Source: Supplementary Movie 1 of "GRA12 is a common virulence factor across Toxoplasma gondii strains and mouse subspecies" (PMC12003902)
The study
The authors use CRISPR screens and knockout parasites to test which Toxoplasma secreted proteins matter during infection in different mouse and parasite strains. One of them is the dense granule protein GRA12. They compare parasites with and without it in macrophages, with or without the immune cytokine interferon gamma (IFNγ).

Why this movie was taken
It is part of the live imaging used to follow infected host cells and parasites over time. Bone marrow-derived macrophages from C57BL/6J mice were pretreated for 24 h with 100 U/ml IFNγ, then infected with type I RH parasites lacking GRA12 (RH ∆GRA12) at about one parasite per cell. After 30 min they were washed and imaged. Single greyscale brightfield panel, no fluorescent marker shown; 40x objective, one frame every 5 min. The printed clock is time post infection (hh:mm), from 00:30 to 08:45. No scale bar. Only this parasite strain and treatment are shown.

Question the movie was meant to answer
What happens to IFNγ-treated macrophages and the parasites over the hours after infection?

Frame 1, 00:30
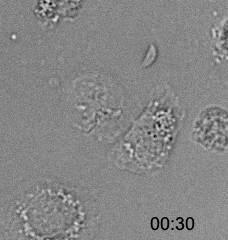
The system is a contest over one compartment. A Toxoplasma tachyzoite glides on its own actin-myosin motor, pushes into a host cell and seals itself in a parasitophorous vacuole made largely from host plasma membrane. There it can feed and divide, shielded from lysosomes. From other work, IFNγ priming loads mouse cells with immunity-related GTPases and guanylate-binding proteins that can coat and rupture this vacuole, killing the parasite and then the host by necrosis (PMC2629126). Type I RH parasites normally blunt that attack with secreted proteins. RH lacking GRA12 still resists Irgb6 coating, yet its vacuoles lose viability in IFNγ-activated macrophages, by an unsettled route that needs IRGM1/IRGM3 (PMC6606796). The movie probes whether vacuole and host survive.

At 30 min the central macrophage is spread and adherent: a thin lamella surrounds a body packed with refractile granules, probably endosomes, lysosomes and lipid droplets. Its neighbour lies flatter, and another holds a ring of granules around a smooth centre. One crescent-shaped body just beyond the central cell has the form of an extracellular tachyzoite, one that has not invaded or was left after washing. I cannot identify a vacuole among the granules, and brightfield cannot show GTPase coating, so which cells are infected remains open.

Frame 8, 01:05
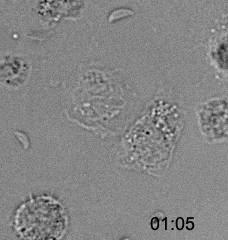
The contest is still partly outside the host: free tachyzoites remain beside the macrophages, keeping new invasions possible well after the wash. The crescent bodies change place and orientation between frames, supporting the earlier identification. Gliding or twirling, driven by the parasite's own actin-myosin motor, probably explains this, although drifting in the medium could contribute. Five-minute sampling is too coarse to follow individuals with confidence; from other work, entry takes well under a minute, so a parasite that disappears need not have invaded.

The host population is mixed. The flatter macrophage raises a long, folded ruffle along one margin, and the central one extends and withdraws its thin lamella, both consistent with actin-driven surveying. The cell with the granule ring draws in its margin and becomes compact, with granules now across its centre: ordinary retraction or an early infection response. By contrast, the granular cell at the upper margin keeps its granules in place, and a small granular cell that arrives at 00:50 settles with its granules equally fixed, so both may already be arrested or dead. No cell visibly lyses, and I still cannot identify a vacuole.

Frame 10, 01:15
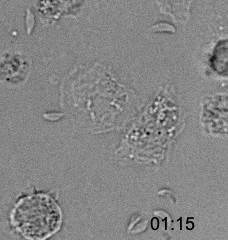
Invasion pressure on the macrophages persists, because at least six free tachyzoites now lie among them, several having come into view near one another. Too little time has passed for a division cycle, so they are more likely arriving parasites than new progeny, though early exit from unseen hosts cannot be excluded. The one beside the upper granular cell swings round almost on the spot, consistent with twirling or tethering at one end. From other work, gliding at about 1 µm/s could cross this field within one frame interval, so the short apparent displacements imply intermittent movement or swapped individuals.

The flatter macrophage dissolves its earlier marginal fold and builds new ones elsewhere, showing rapid actin turnover, while the central cell extends a thin tip and reshuffles its granules. The compact round cell bears short spikes, either filopodia or retraction fibres. A cell at the edge of view becomes a smooth, dark-rimmed sphere, perhaps detaching or dying, though a focus change could contribute. No vacuole is yet identifiable.

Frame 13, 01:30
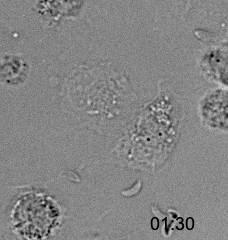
Free parasites keep probing the macrophages, but contact does not reliably lead to entry. One tachyzoite reaches the rounded macrophage at the edge of view by 01:25, then lies beside it at 01:30, still outside. Another shifts against the upper granular cell and is no longer visible five minutes later. It may have slipped beneath the cell, invaded or glided off; that cell's granules have stayed fixed from the start, so it may not be a living target.

The edge macrophage I thought might be detaching or dying now looks alive: it grows short spikes, shows granular cytoplasm and comes up against its neighbour, which rounds from an angular outline. Probably it is resettling. In the compact round cell, dark granules pile up along one side, the bright rim fades and thin fibres trail from the margin. This could be flattening, but the one-sided packing and slowing of its granules also suggest failing organelle transport. The flatter macrophage dissolves its folds and gathers granules centrally. Two dense bodies persist in the central cell, perhaps lipid droplets. No cell has visibly lysed, so any vacuole attack remains hidden.

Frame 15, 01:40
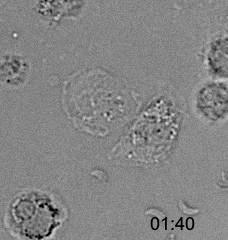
The compact macrophage has abruptly reorganised and is probably dying. Within five minutes, by 01:40, a smooth, sharp-edged sphere almost as wide as a tachyzoite is long stands out from its cytoplasm, its dark granules lie pressed along the opposite side, and a smooth pale skirt surrounds the cell. From other work, IFNγ-treated cells whose Toxoplasma vacuoles rupture die with just such a sudden restructuring, the condensed nucleus separating from the cytoplasm behind a clear margin (PMC2629126), and in pyroptotic macrophages the nucleus rounds as membrane integrity is lost (PMC6294780). So the sphere is most likely the rounded nucleus and the skirt a swelling membrane. A parasitophorous vacuole remains possible, because faint streaks lie inside, but no parasite outline is clear; a spreading lamella could also give the skirt.

The flatter macrophage looks irregular at 01:35, then raises a nearly continuous ruffle around much of its margin, so its actin is still remodelling quickly. The central macrophage withdraws its upper tip and extends a pointed process on the opposite side, so the crisis is confined to one cell.

About five tachyzoites remain outside. The one beside the central cell reorients, then is no longer there; it may have moved rather than entered.

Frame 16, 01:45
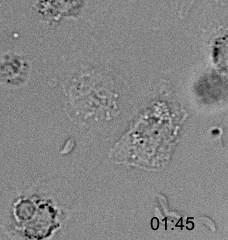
The compact macrophage has nearly stopped. Between 01:40 and 01:45 its granules hardly move, the sphere keeps its place with a sharper rim, and the smooth skirt around it is no longer clear. Cells with a working cytoskeleton reshuffle granules within five minutes, as the central and flatter macrophages do here, so this halt supports death. In pyroptotic macrophages, for comparison, movement ceases as the membrane becomes permeable (PMC5682879). Nucleus remains my best reading of the sphere; a vacuole is not excluded.

The rounded neighbour of the edge macrophage also changes: its granules and crisp margin give way to a blurred, dark disc with a broad halo, while the edge macrophage itself stays sharp, so this is not a whole-field focus shift. It has probably lifted off the substrate. I see no collapse or released contents, so death is not established. A compact dark body now lies nearby, either debris or a tachyzoite standing on end.

The flatter macrophage dissolves its ruffle again, while the central one broadens its lamella. Several tachyzoites remain outside, repositioned.

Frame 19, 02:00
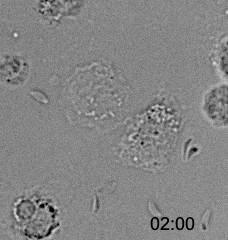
The compact macrophage has almost certainly died. Its granules and sphere are now fixed, and from 01:50 a very thin membrane bubble, about one and a half tachyzoite lengths across, bulges from its margin. From other work, dying macrophages with leaky membranes stop moving and then push out such rounded extrusions as they swell (PMC5682879), so a lytic, necrosis-like death fits better than apoptosis. Whether infection caused it is not shown, since I never saw a parasite enter.

The detached neighbour of the edge macrophage stays a blurred disc through 01:55, then returns to the focal plane by 02:00 with a crisp margin and granular cytoplasm, slightly displaced. It has probably floated up and settled again intact, though a sharp outline does not prove it is alive. The edge macrophage puts out a granular, uneven fringe, probably renewed spreading.

The compact dark body nearby now looks like a tachyzoite seen end-on: an elongated parasite lies against it at 01:50, and by 02:00 two slender bodies lie beside the central macrophage. About six parasites remain outside, so there is no clear depletion by invasion. The flatter macrophage spreads more widely toward the central one, which briefly retracts its pointed process and re-extends it.

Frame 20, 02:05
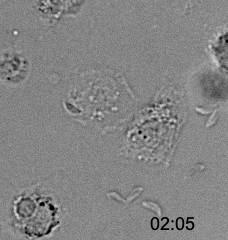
A tachyzoite has now probably engaged the flatter macrophage. A parasite-sized, pointed body with a dark interior and bright rim sits at the margin facing where a free tachyzoite lay five minutes ago. It may be attached, entering, or caught above or below the lamella; brightfield cannot separate these, and it lacks the constriction that would mark invasion in progress. The host simultaneously gathers granules inward and raises straight folds along other edges, but it has cycled ruffles before, so this need not be a response to contact.

The edge macrophage's neighbour blurs and shifts against it again, so its resettling at 02:00 was brief and its adhesion remains weak. Two tachyzoites now lie beside it, without evidence that they caused the detachment.

In the central macrophage, granules frame a smooth oval, probably the nucleus, with the two dense bodies at its edge. The compact cell stays fixed, as expected of a corpse. About six parasites remain clearly free and have repositioned, so motility continues.

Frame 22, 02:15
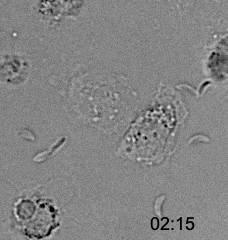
Free tachyzoites are still exploring rather than clearly entering hosts, and one probably shows twirling. At the same spot it lies flat at 02:05, appears as a dense end-on dot at 02:10, then lies flat again. A parasite tethered by its posterior end and rising upright would do this, although swapped individuals remain possible.

The parasite-sized body at the flatter macrophage's margin is gone by 02:10, while tachyzoites lie just outside. That weakens my reading of engagement: it probably detached or was only caught against the lamella, though unseen entry is possible. A dark round body appears among that host's granules at 02:10 and is lost by 02:15, too brief to call a vacuole. The host dissolves its straight folds and spreads thinly.

The floating neighbour leaves view by 02:10 and is not seen at 02:15, so it had lost its hold on the substrate. The edge macrophage itself stays, granular and sharp, with a tachyzoite touching it at 02:15. The central cell becomes a smoother oval and reshapes its lamella. The compact corpse is unchanged, its thin membrane bubble still attached, and about seven parasites remain outside.

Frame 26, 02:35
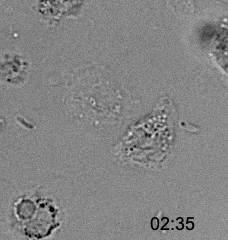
Fewer tachyzoites now lie free, about four compared with seven at 02:15, but this could mean entry, gliding out of view or hiding beneath cells. The best entry candidate is at the edge macrophage: by 02:25 a parasite-sized elongated body lies along its margin, and by 02:30 a thin lamella with a curved fold occupies that place. This could be a parasite entering or being engulfed, or simply a ruffle. By 02:35 the lamella is gone and a blurred dark body sits out of focus there, perhaps the floating neighbour back in view, so infection is unproven.

The central macrophage packs granules toward its narrow end at 02:30, then redistributes them and forms ridges over the previously smooth oval, probably dorsal folds accompanying contraction. The flatter one raises a circular ruffle at 02:25 and dissolves it within five minutes.

In contrast, the compact macrophage's granules and compartment do not move over these 20 minutes, and its thin membrane bubble persists. This confirms a dead cell whose organelles stay trapped inside, not a quiescent one, even though its dense outline looks intact.

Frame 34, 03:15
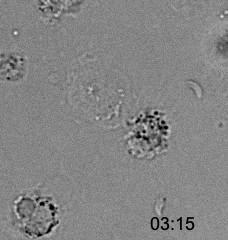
The central macrophage has abruptly lost its spread form. Through 03:10 it still holds a broad lamella and keeps shuffling its granules; five minutes later the lamella is gone and the cell is a compact, knobbly ball with darker, crowded granules. The whole cell must have contracted and released its adhesions. This could be the start of host death, perhaps after vacuole rupture, and the knobs could be blebs. However, I saw no parasite enter it and see no ballooning or spilled contents, so reversible rounding remains possible. Whether it respreads will be the test.

A tachyzoite beside it keeps reorienting over 35 minutes without entering, if it is one individual. The flatter macrophage goes on remodelling its ruffles, so the collapse is specific to one cell. The edge macrophage has largely left view, leaving its possible infection unresolved.

The compact macrophage remains a fixed corpse with its thin membrane bubble. If the central cell is dying too, it takes a different route so far: contraction into knobs rather than a clearly demarcated nucleus and sudden standstill.

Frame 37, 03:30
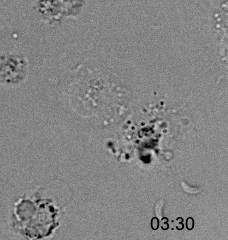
The central macrophage is now dying: it never respreads, which makes the reversible rounding I left open very unlikely. At 03:20 it is still one granule-packed body with fine retraction fibres; by 03:25 smooth, pale blebs bulge from its margin, and five minutes later it has broken into scattered granules, vesicles and a very dense mass. Blebs form where membrane pulls away from a contracting or failing actin cortex. Contraction, then blebbing and fragmentation, resembles apoptosis more than the single balloon typical of pyroptosis, and the dense mass could be condensed nucleus. Morphology alone cannot settle this, nor show whether the membrane has ruptured.

From other work, IFNγ-driven vacuole rupture can kill the host, so that is a plausible cause, but I see no vacuole or parasite emerging from the remains. Two free tachyzoites nearby keep reorienting, one apparently standing end-on at 03:25.

The adjoining flatter macrophage still remodels its ruffles, so death has not spread to it. The compact macrophage remains essentially frozen.

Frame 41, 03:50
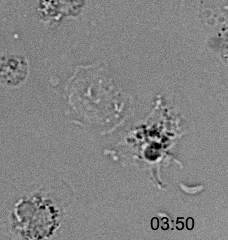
The central macrophage is probably still dying, but its parts regroup rather than scatter further. Granules draw back into a connected, roughly triangular body. A thin process projects at 03:35, is gone by 03:40, and by 03:50 two slender processes extend toward the nearby tachyzoite. Meanwhile the granules slow: their arrangement changes almost completely between 03:25 and 03:30 but is largely preserved from 03:45 to 03:50. Waning movement fits a failing cell better than a recovery, and dying cells can also extend and withdraw beaded protrusions. Reversible contraction is not excluded.

From 03:40 a dark, rounded compartment with a sharp rim persists in this cell, nearly a tachyzoite length across. It could be a condensed nucleus, a phagosome or a vacuole holding a parasite; no parasite outline is clear.

The neighbouring flatter macrophage builds curved dorsal folds at 03:45, then new marginal ruffles. The closest tachyzoite stays almost in place while another keeps reorienting. The compact corpse's smooth compartment starts to lose contrast, but other motionless cells change with it, so a slow focus shift explains this better than biology. A granular cell with pale vesicles enters at the field's edge, its identity uncertain.

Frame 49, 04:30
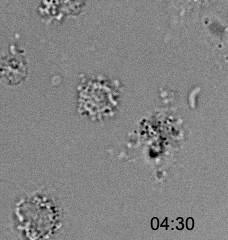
A second spread macrophage now collapses, and the first reaches its final breakdown. The flatter macrophage is still spread and ruffling at 04:25; five minutes later it is a small, knobbly ball of crowded granules, repeating the central cell's contraction at 03:15. Its adhesions must have released almost at once. Death is likely but not proven, and the curved body at its margin could be a leftover fold or a parasite.

The central cell is nearly still until 04:20, then reorganises abruptly. Its sharp-rimmed dark compartment elongates at 04:25 and looks small and dense at 04:30. Its lower process hardly changes for 25 minutes, then breaks into a bead, so it was probably a passive retraction fibre. Vacuole rupture or parasite exit could drive these collapses, but I see neither.

Tachyzoites remain motile outside; from 04:15 one lies against the small granular macrophage, whose granules have not moved since it arrived, so this is contact with an arrested or dead cell. The compact corpse loses its smooth compartment from view by about 04:25, while the other motionless cells and a still speck change over the same half hour. The focal plane has therefore shifted; the structure need not have collapsed.

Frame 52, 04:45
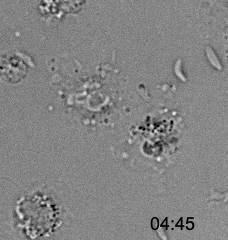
The flatter macrophage is now almost certainly dying, repeating the central cell's contraction, blebbing and disruption over about 15 minutes. By 04:35 blebs and granules crowd around a bright-rimmed disc. By 04:40 the cell body loses definition, and at 04:45 vesicles surround a smaller ring, about a tachyzoite length across. That ring may be the nucleus persisting as the cytoplasm breaks up, although a vacuole remains possible. Contraction and blebbing resemble apoptosis, but brightfield cannot show when the membrane fails.

The central cell's compartment is rounded and sharp-rimmed again from 04:35, with two dark lobes, and the granules around it then come almost to rest. Clumped chromatin would explain the lobes; enclosed parasites are less likely but possible.

Free tachyzoites increase from two at 04:35 to about six at 04:45. Some come in from the edges, but one faint body with a dark tip now lies between the two dying cells, where none lay five minutes before. It could be a parasite released as its host broke up, or simply one that glided in; I did not see it leave a cell. Another still lies against the inert small granular macrophage without visibly entering.

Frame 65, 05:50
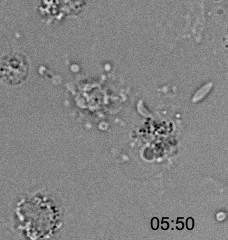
The flatter macrophage passes from active-looking disassembly to an inert corpse. At 04:55 thin, partly beaded processes radiate from it, so my 04:45 picture of finished fragmentation was premature. By 05:05 most are gone; leftover pieces around the body then slowly round into vesicles, as membrane tubes do once nothing holds them stretched. Beaded apoptotic protrusions or exposed retraction fibres would both fit. From 05:10 a pale, granule-free bubble swells from one side and pales to a thin outline by 05:50, suggesting membrane failure (secondary necrosis), although I see no rupture.

The central macrophage is dead: its granules stay fixed from about 04:55, and from the same time a very thin membrane bubble, about one and a half tachyzoite lengths across, bulges from its lower side. Its compartment loses its two-lobed look for one smooth disc, which favours condensed nucleus over paired parasites.

A curved tachyzoite lies clearly between the two dying hosts at 04:50, but its origin was not seen. Two parasites that were apart come together by 04:55, and two lie paired nearby until 05:40, repeatedly reorienting; by 05:50 one parasite touches the central corpse. Another moves off the inert small granular macrophage without entering. The compact corpse is unchanged.

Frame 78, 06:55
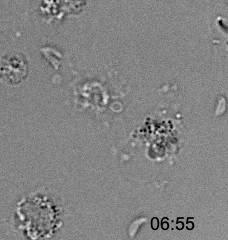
The flatter macrophage's corpse suddenly loses much of its remaining content. Between 05:50 and 05:55, within one interval, nearly all surrounding vesicles vanish and the body shrinks to a low-contrast remnant; its pale bubble survives only as a thin, empty-looking ring that tightens afterward. Membrane failure, with vesicles bursting together, would explain this and supports secondary necrosis. In the central corpse the granules stay fixed while its thin membrane bubble slowly enlarges, as a leaky swelling remnant might. Its compartment shifts inward and looks mottled again by 06:20, weakening my use of its smoothness to favour a nucleus over parasites.

Tachyzoites remain motile: the one touching the central corpse comes away by 05:55, and one lies on its other side at 06:20 before moving off. Beside the small granular macrophage, two clearly separate parasites lie side by side at 06:30, appear as one broad body with a dark midline at 06:35, then join a third to form V shapes by 06:45. The pair is therefore best read as independent parasites overlapping; daughters still joined after endodyogeny are unlikely, though a recent division elsewhere cannot be excluded. Neither the small granular nor the compact macrophage responds; both have long been inert.

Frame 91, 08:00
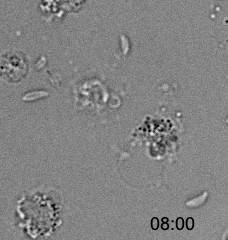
The surviving system is now mostly extracellular: tachyzoites stay motile among hosts that are dead or inert. Two parasites still cross or bend together at 07:05, with dense spots at the tips of the curved one, but by 07:15 separate single parasites occupy that area. Since they had lain apart earlier, these are most simply overlapping parasites pulling apart, and division remains unproven. Parasites then gather beside the small granular macrophage, two lying end to end at 07:30, and constantly reorient without visible entry. Another touches the central corpse at 07:40 and is gone from it ten minutes later.

The corpses scarcely change, except that the thin membrane bubble on the central one keeps enlarging, to about two tachyzoite lengths across by 08:00. It shows in single frames only at times because it is so faint, but it does not come and go. A bubble this large and empty-looking fits plasma membrane lifted from a corpse that has lost its grip on water and ions. The compact and small granular macrophages remain static. From other work, RH divides roughly every 6–8 h, so a productive vacuole could hold two parasites by now; I see none clearly, though the mottled compartment in the central corpse remains unresolved.

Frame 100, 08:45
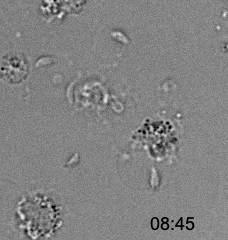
By the last frame, motile tachyzoites outlast hosts that are dead or inert. One drifts or glides around the central corpse, beside it at 08:20; a parasite, possibly the same one, then points at it from below from 08:25 to 08:45, lying at or across the corpse's thin membrane bubble. Another repeatedly contacts the flatter macrophage's corpse, tip-first at 08:40 and curved along its margin at 08:45. I see no entry; dead cells probably offer surface without a route to a replicative vacuole. Others reorient nearly in place, with foreshortening consistent with twirling.

The empty ring beside the flatter corpse stays round through 08:20, then becomes a tethered teardrop. That pliability fits the membrane bubble that swelled there at 05:10. The central corpse's faint bubble is still present at the end, so its membrane has not fully collapsed.

Three macrophages have died in view without clear parasite replication: the compact one stopped and ballooned, while the central and flatter ones contracted, blebbed and then swelled. That fits IFNγ-driven host death, but neither infection, vacuole rupture nor GRA12's role is demonstrated here without markers or a comparison.

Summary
Toxoplasma tachyzoites need a living host and an intact vacuole to multiply. In other work, IFNγ-primed cells attack that vacuole with GTPases and, once it ruptures, die by necrosis (PMC2629126). Here three macrophages die one after another. The compact one goes first: between 01:35 and 01:40 a sharp sphere, probably its nucleus, stands out, its granules stop by 01:50, and a thin membrane bubble bulges out. The central and flatter macrophages keep ruffling and shuffling granules meanwhile. The central one contracts between 03:10 and 03:15, blebs by 03:25, slows, reorganises at 04:25 to 04:35, and is fixed from about 04:55 with a growing membrane bubble. The flatter one contracts between 04:25 and 04:30, blebs, grows beaded processes, swells a bubble from 05:10 and loses its vesicles between 05:50 and 05:55. Two other granular cells are motionless throughout. One edge cell floats away by 02:10. Tachyzoites keep moving outside until 08:45, some against corpses. I saw no definite vacuole, entry or division.

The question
The movie answers partly. IFNγ-treated macrophages die within hours of exposure to RH ∆GRA12: all three that are active at first and stay in view are dead by about 06:00. Membrane bubbles point to a lytic end, although contraction and blebbing come first in two. Extracellular tachyzoites persist and stay motile, with no clear intracellular growth. The fate of intracellular parasites is not answered, because I could not establish which macrophages were infected; the sphere in the compact cell and the mottled compartment in the central one could be nuclei or hold parasites. Vacuole rupture, the type of death and any effect of GRA12 or IFNγ cannot be judged without markers, GRA12-positive parasites and untreated or uninfected macrophages.

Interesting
1. The macrophages seem to die in two styles. The compact one stops and balloons within about 15 minutes; the central and flatter ones contract within five minutes, bleb, and swell only later. These could be different death programmes, or one programme in differently spread cells. I am confident of the sequences, not the mechanism. Faster imaging with membrane-integrity and caspase reporters, and gasdermin-deficient or ROCK-inhibited macrophages, would test it.

2. Very thin membrane bubbles persist for hours on the compact and central corpses, and the central one widens from about one and a half to two tachyzoite lengths between 04:55 and 08:00. This may be plasma membrane lifting from a leaky corpse. I am confident they are there; membrane and volume dyes would show what they hold. The compact cell's sphere fades between 03:40 and 04:25 because the focus shifts, as other motionless cells change with it.

3. Free tachyzoites increase from two at 04:35 to about six at 04:45, as the flatter macrophage breaks up, and one appears between the two dying cells. They may be parasites escaping a dying host, or arrivals from outside. The count is fairly sure, the origin is not. Parasites marked before entry, imaged every few seconds, and an egress inhibitor would test it.

